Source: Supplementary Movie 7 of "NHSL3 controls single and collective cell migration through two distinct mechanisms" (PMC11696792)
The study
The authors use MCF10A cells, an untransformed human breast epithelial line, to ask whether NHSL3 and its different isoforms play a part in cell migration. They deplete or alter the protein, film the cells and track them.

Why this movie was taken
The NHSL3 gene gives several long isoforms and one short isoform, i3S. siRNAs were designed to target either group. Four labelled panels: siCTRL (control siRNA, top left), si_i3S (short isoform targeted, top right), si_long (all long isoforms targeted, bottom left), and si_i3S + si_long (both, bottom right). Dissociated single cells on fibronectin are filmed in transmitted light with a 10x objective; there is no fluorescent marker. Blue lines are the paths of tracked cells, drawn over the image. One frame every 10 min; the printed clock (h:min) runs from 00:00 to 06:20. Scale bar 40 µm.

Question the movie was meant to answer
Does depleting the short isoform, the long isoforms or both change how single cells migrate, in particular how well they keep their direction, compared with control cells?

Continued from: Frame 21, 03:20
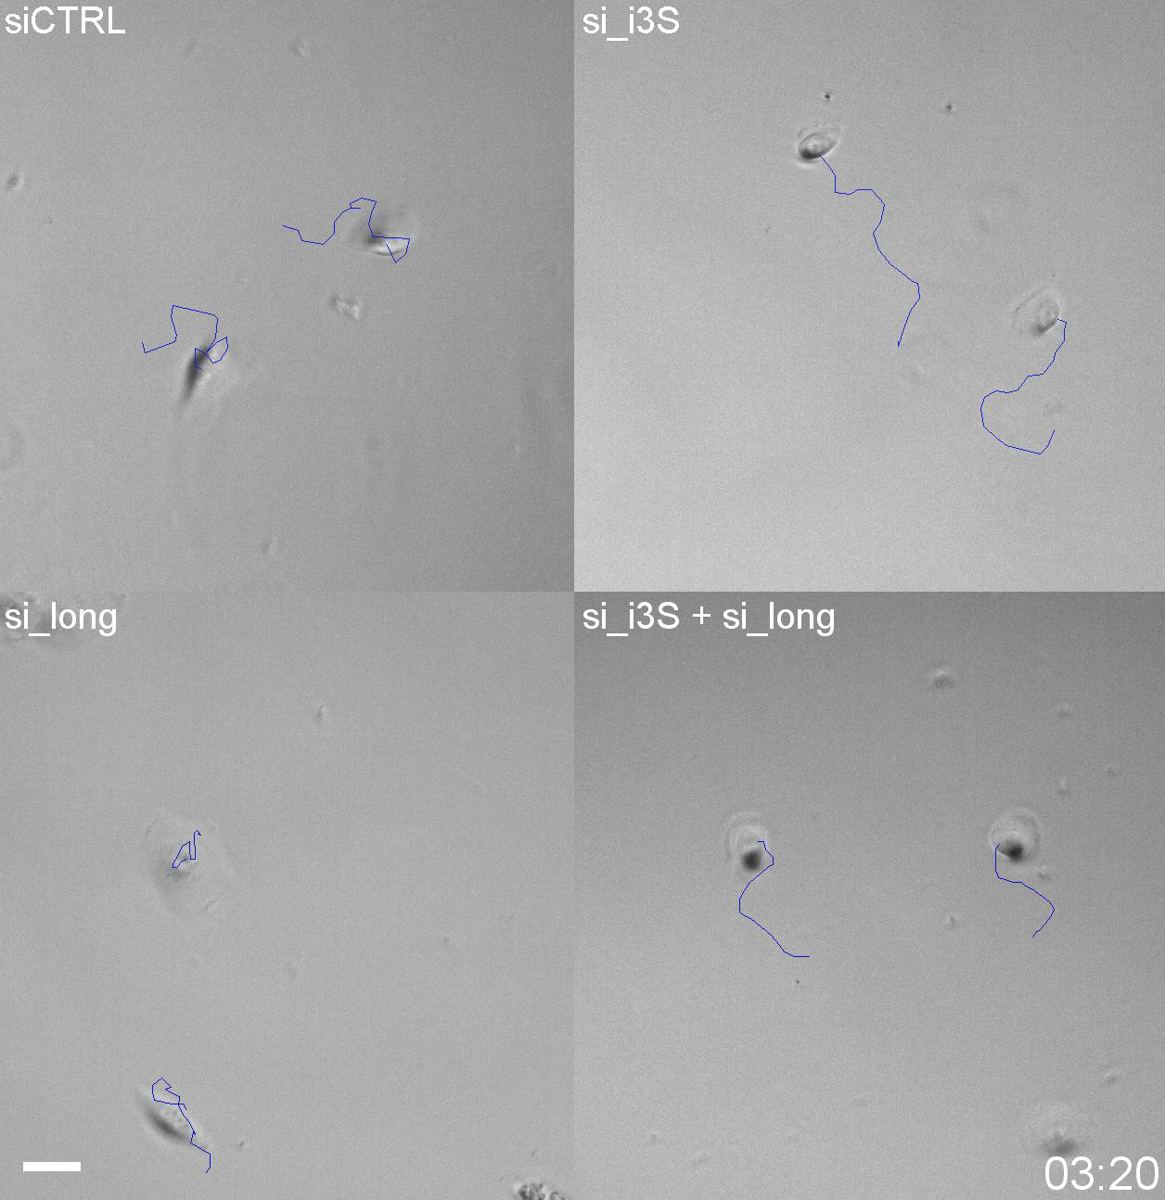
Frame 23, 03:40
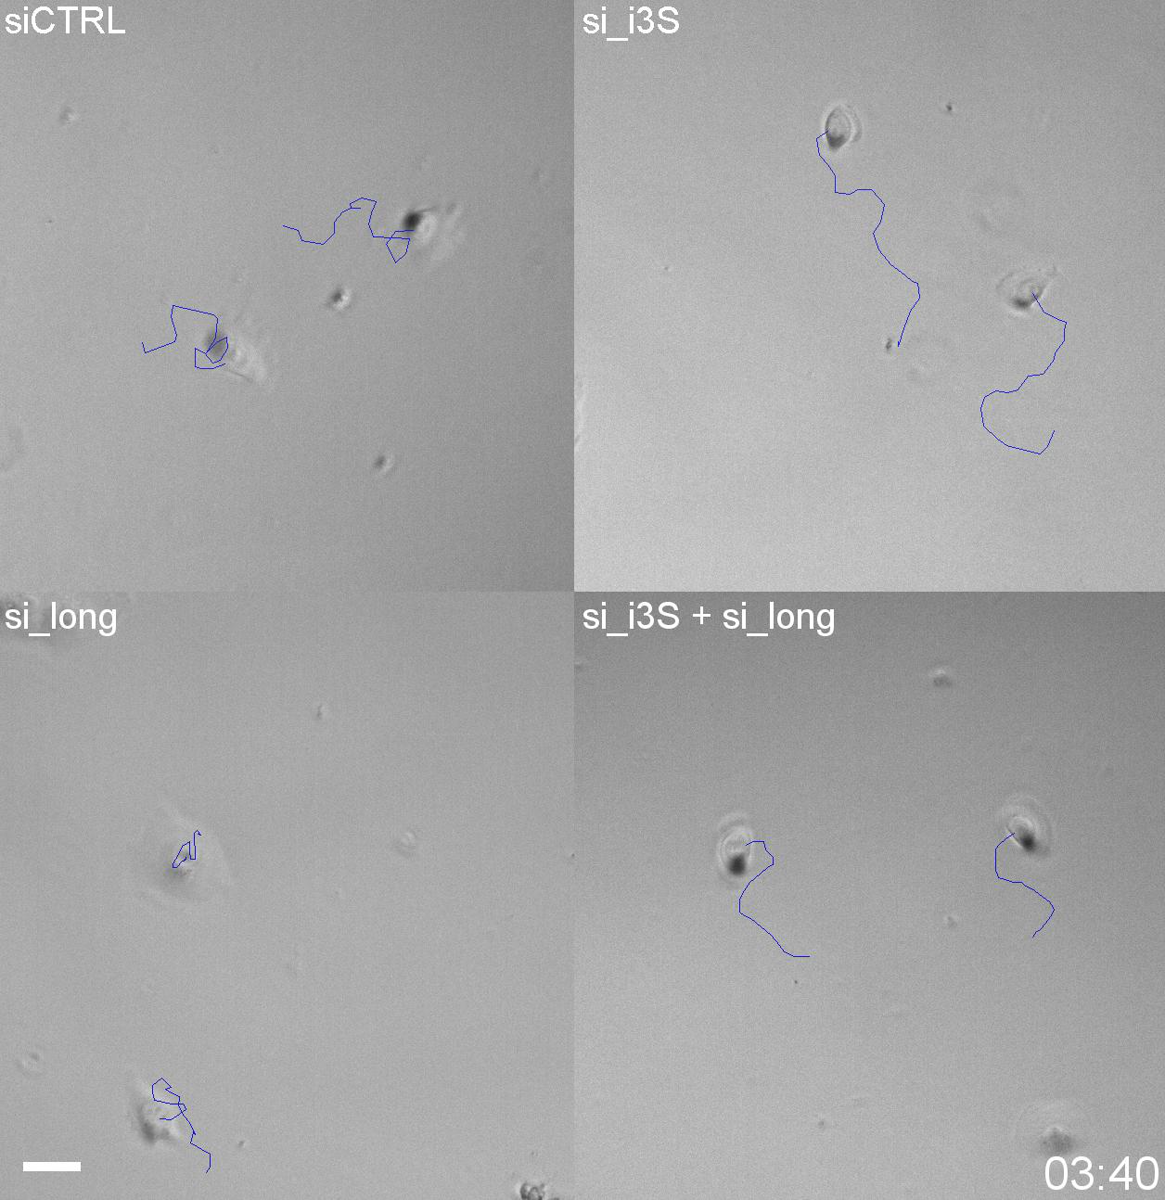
Both control cells rebuild a single front-rear axis, probably as myosin gathers the rear while branched actin widens one front. The upper cell's reversal proves brief: its body stands up into a ridge behind a new lamella by 03:30, then condenses and moves about 15 µm, closing a small loop back near its earlier furthest point. So the old direction was lost only temporarily. The lower cell's long ridge shortens in two steps as its lamella lengthens, and it moves about 15 µm that way, but over old ground.

The upper i3S-targeted cell rotates its thick rear and bends its path. The lower one follows through on its turn, covering about 25 µm as it flattens broadside.

The flat si_long cell grows an angular margin without travelling. Its companion stays a spindle to 03:30, then respreads while doubling back about 15-20 µm, so that elongation did not commit it to a heading.

Both double-targeted cells creep on, about 10-15 µm, keeping their compact bodies behind their rims.

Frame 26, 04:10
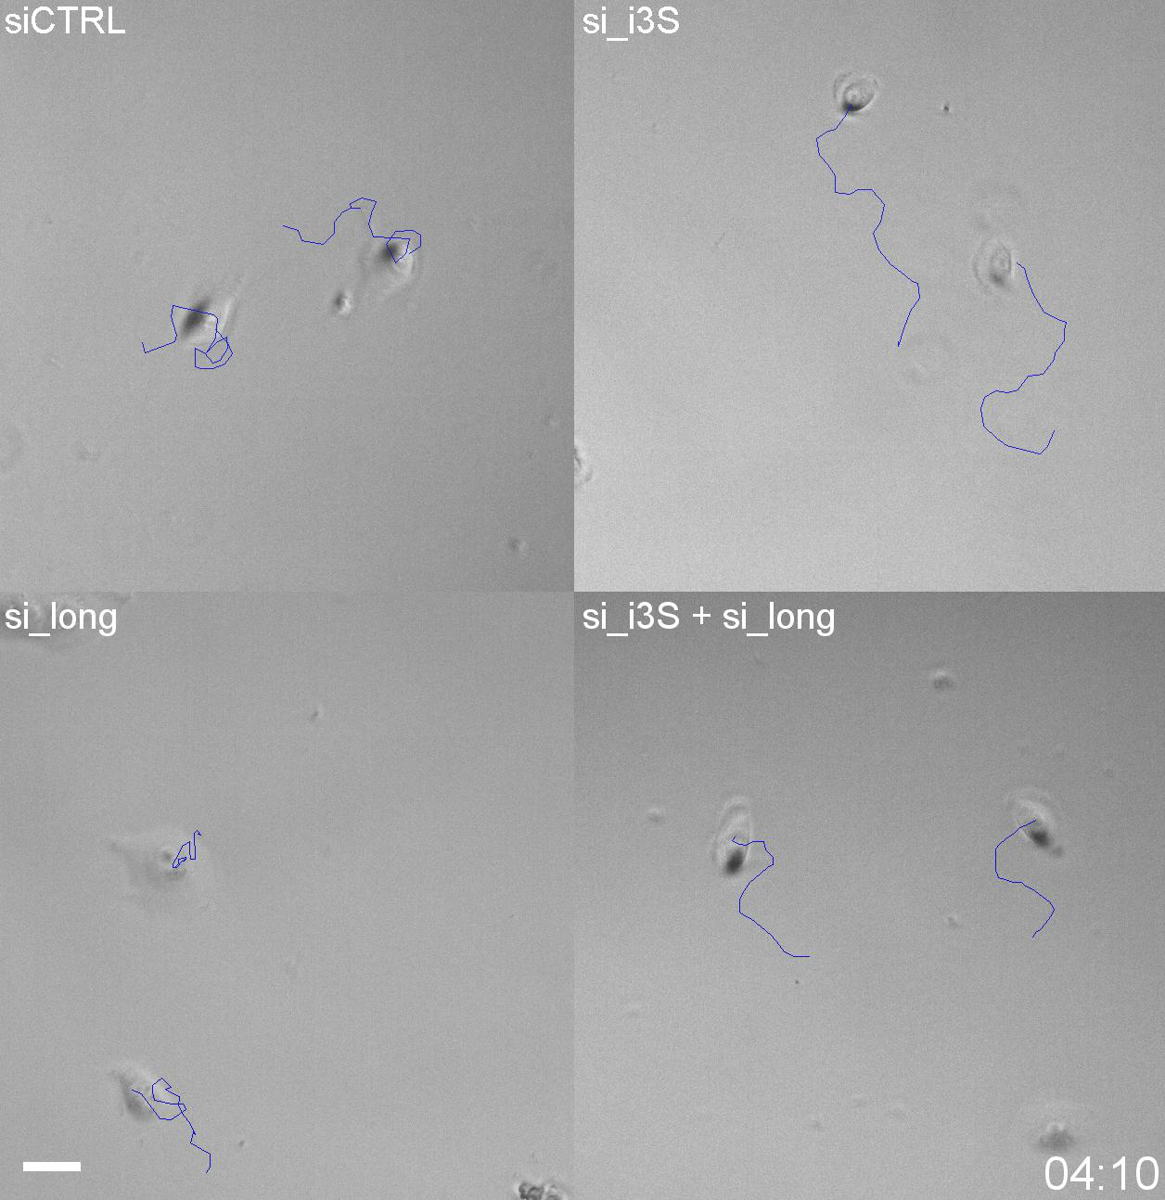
Both control cells lose the fronts they had just rebuilt. The lower one stretches its lamella further at 03:50, then withdraws it by 04:00 and backs away about 15-20 µm as its body becomes an oblique ridge, probably because the front's adhesions failed while contraction continued. A thin rim remains on the flank it is leaving. The upper cell's lamella swings around its body and the path curls back into another small loop, so the recovery of direction I noted at 03:40 did not last.

The i3S-targeted cells each progress about 25-30 µm: the upper bends toward its rim, while the lower rotates from broadside to upright.

The flat si_long cell extends a pointed, angular margin with little net travel. Its companion condenses behind a crescent front, then elongates and moves about 25 µm out of its tangle, so it can still polarise.

Both double-targeted cells lengthen behind stable rims and advance roughly 10-20 µm. Controls now wander most locally apart from the flat si_long cell, but two cells per condition remain anecdotal.

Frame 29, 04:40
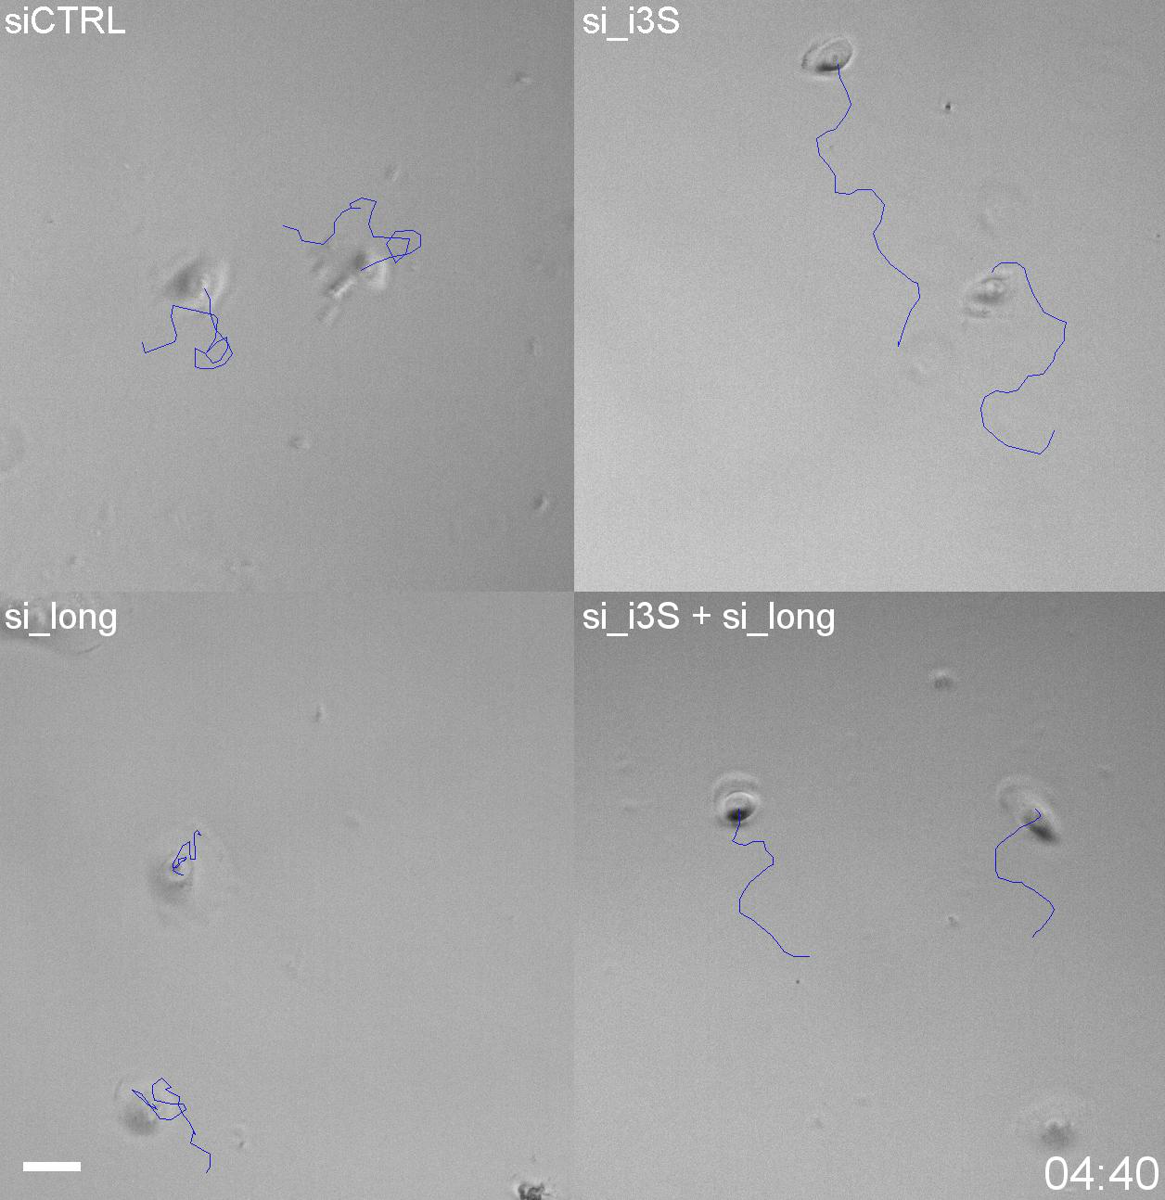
Rear retraction catches up with the front in the left double-targeted cell: its trailing end travels roughly 30 µm while its rim advances only about 20 µm or less, so the long body becomes compact, probably as myosin contracts and rear adhesions release. Its neighbour keeps its rim but nearly stalls, so a visible front does not guarantee traction.

Both control cells leave their tangles. The lower covers about 35 µm, slowing each step, with its lamella along one flank rather than straight ahead. The upper heads about 30 µm along a nearly straight line toward the small body beside it, which meets its margin by 04:30; finger-like projections appear there by 04:40. Contact may be bending this path, independently of NHSL3.

The upper i3S-targeted cell turns broadside yet covers about 30-35 µm; the lower hooks back about 20 µm.

The flat si_long cell withdraws its angular margin and condenses, shifting less than 10 µm. Its companion doubles back 15-20 µm and rounds up, so the polarity I noted at 04:10 was brief.

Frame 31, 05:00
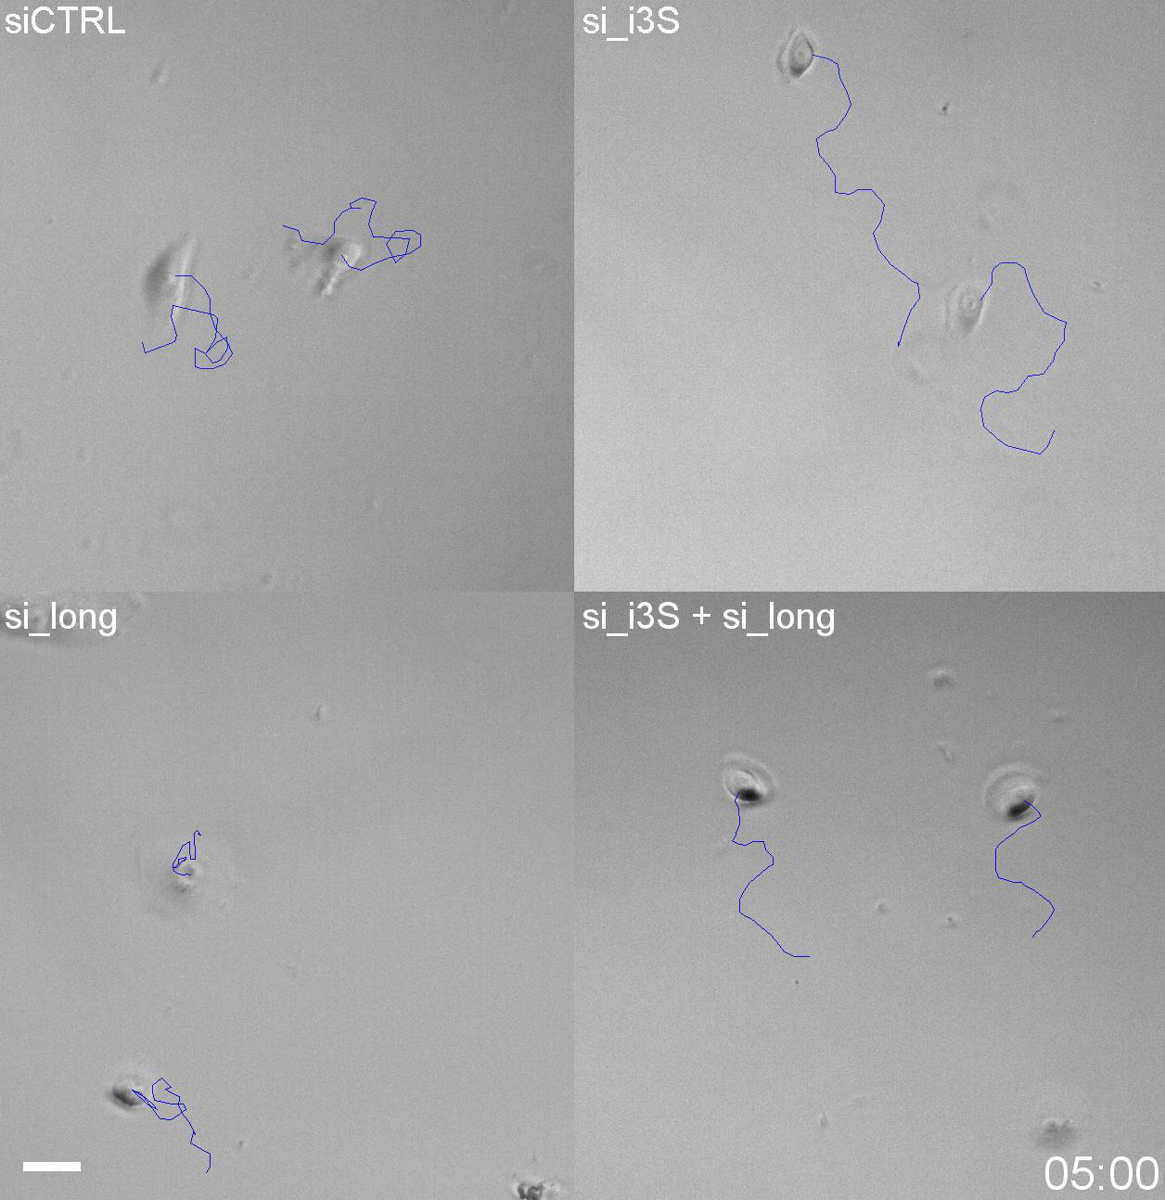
Rear retraction now frees the right-hand double-targeted cell, as it did its left neighbour earlier. Its long trailing end gathers in by roughly 20 µm while its rim advances much less, turning its path sharply, probably as myosin draws in the rear. The left cell gains about 12 µm, and its outline now bulges to one side of its centre, a possible next turn.

The upper control cell carries on past its finger-like projections, about 15-20 µm with a veer, with a ragged, streaked margin on its far side. The projections shorten, so they may be trailing attachments rather than a new front, or the small body may be deflecting the cell. The lower control cell stretches into a ridge and turns, moving broadside about 20-25 µm. It travels toward its darker side, so in these control cells the dark edge is not reliably the rear.

Both i3S-targeted cells turn and cover about 20 µm, the upper now broadside, the lower rounding before elongating as it doubles back.

The flat si_long cell respreads into a wide disc, so its condensation at 04:40 was transient. Its companion contracts into a dense body and retraces older ground by 15-20 µm.

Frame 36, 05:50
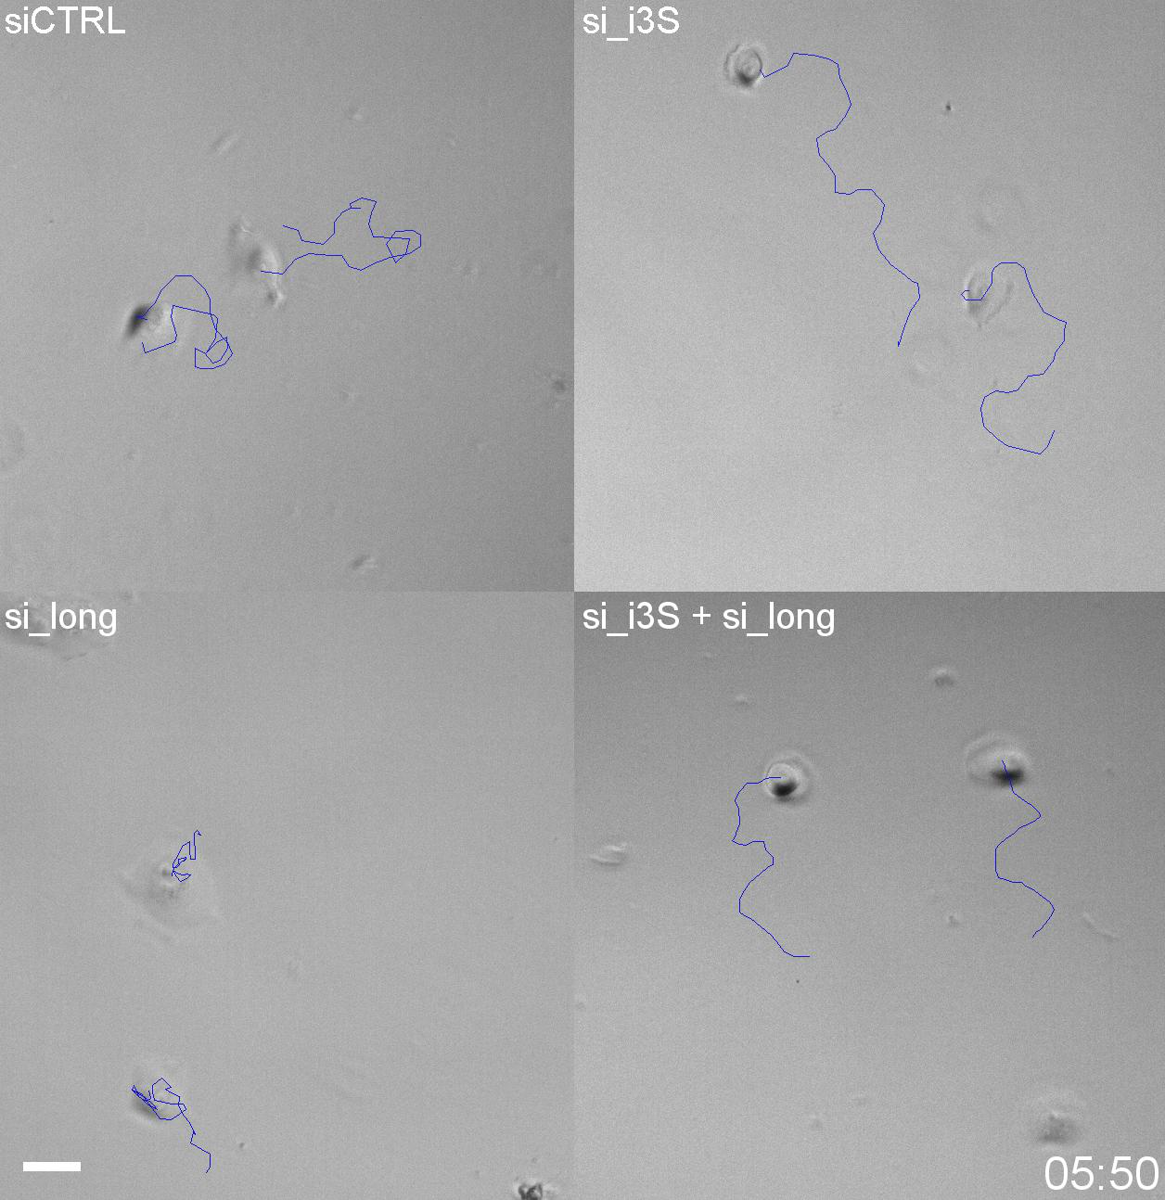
The upper control cell keeps to one direction, which weakens my impression that controls mostly wander locally. It crawls roughly 60 µm with gentle bends toward its ragged margin, extending a run under way since about 04:20, while the finger-like projections travel along its flank, so they are probably carried or dragged attachments rather than a front. The lower control cell covers about 40 µm, stretches out, then collapses into a dense body near its starting point by 05:50, when its path already hooks back a few micrometres, probably as contraction overtakes protrusion at the old front.

In the double-targeted panel, the left cell swings sideways about 30 µm, toward the side where its outline already bulged at 05:00, so protrusion there probably set the turn. Its neighbour advances a similar distance more evenly behind its rim.

The upper i3S-targeted cell bends and travels about 35 µm, then rounds up and slows. The lower takes one more 10 µm step, then stalls in a tiny hook as its body flattens.

The flat si_long cell fans a wide, angular lamella to one side, yet shifts only 10-15 µm, again protrusion without effective traction. Its companion doubles back over its tangle.

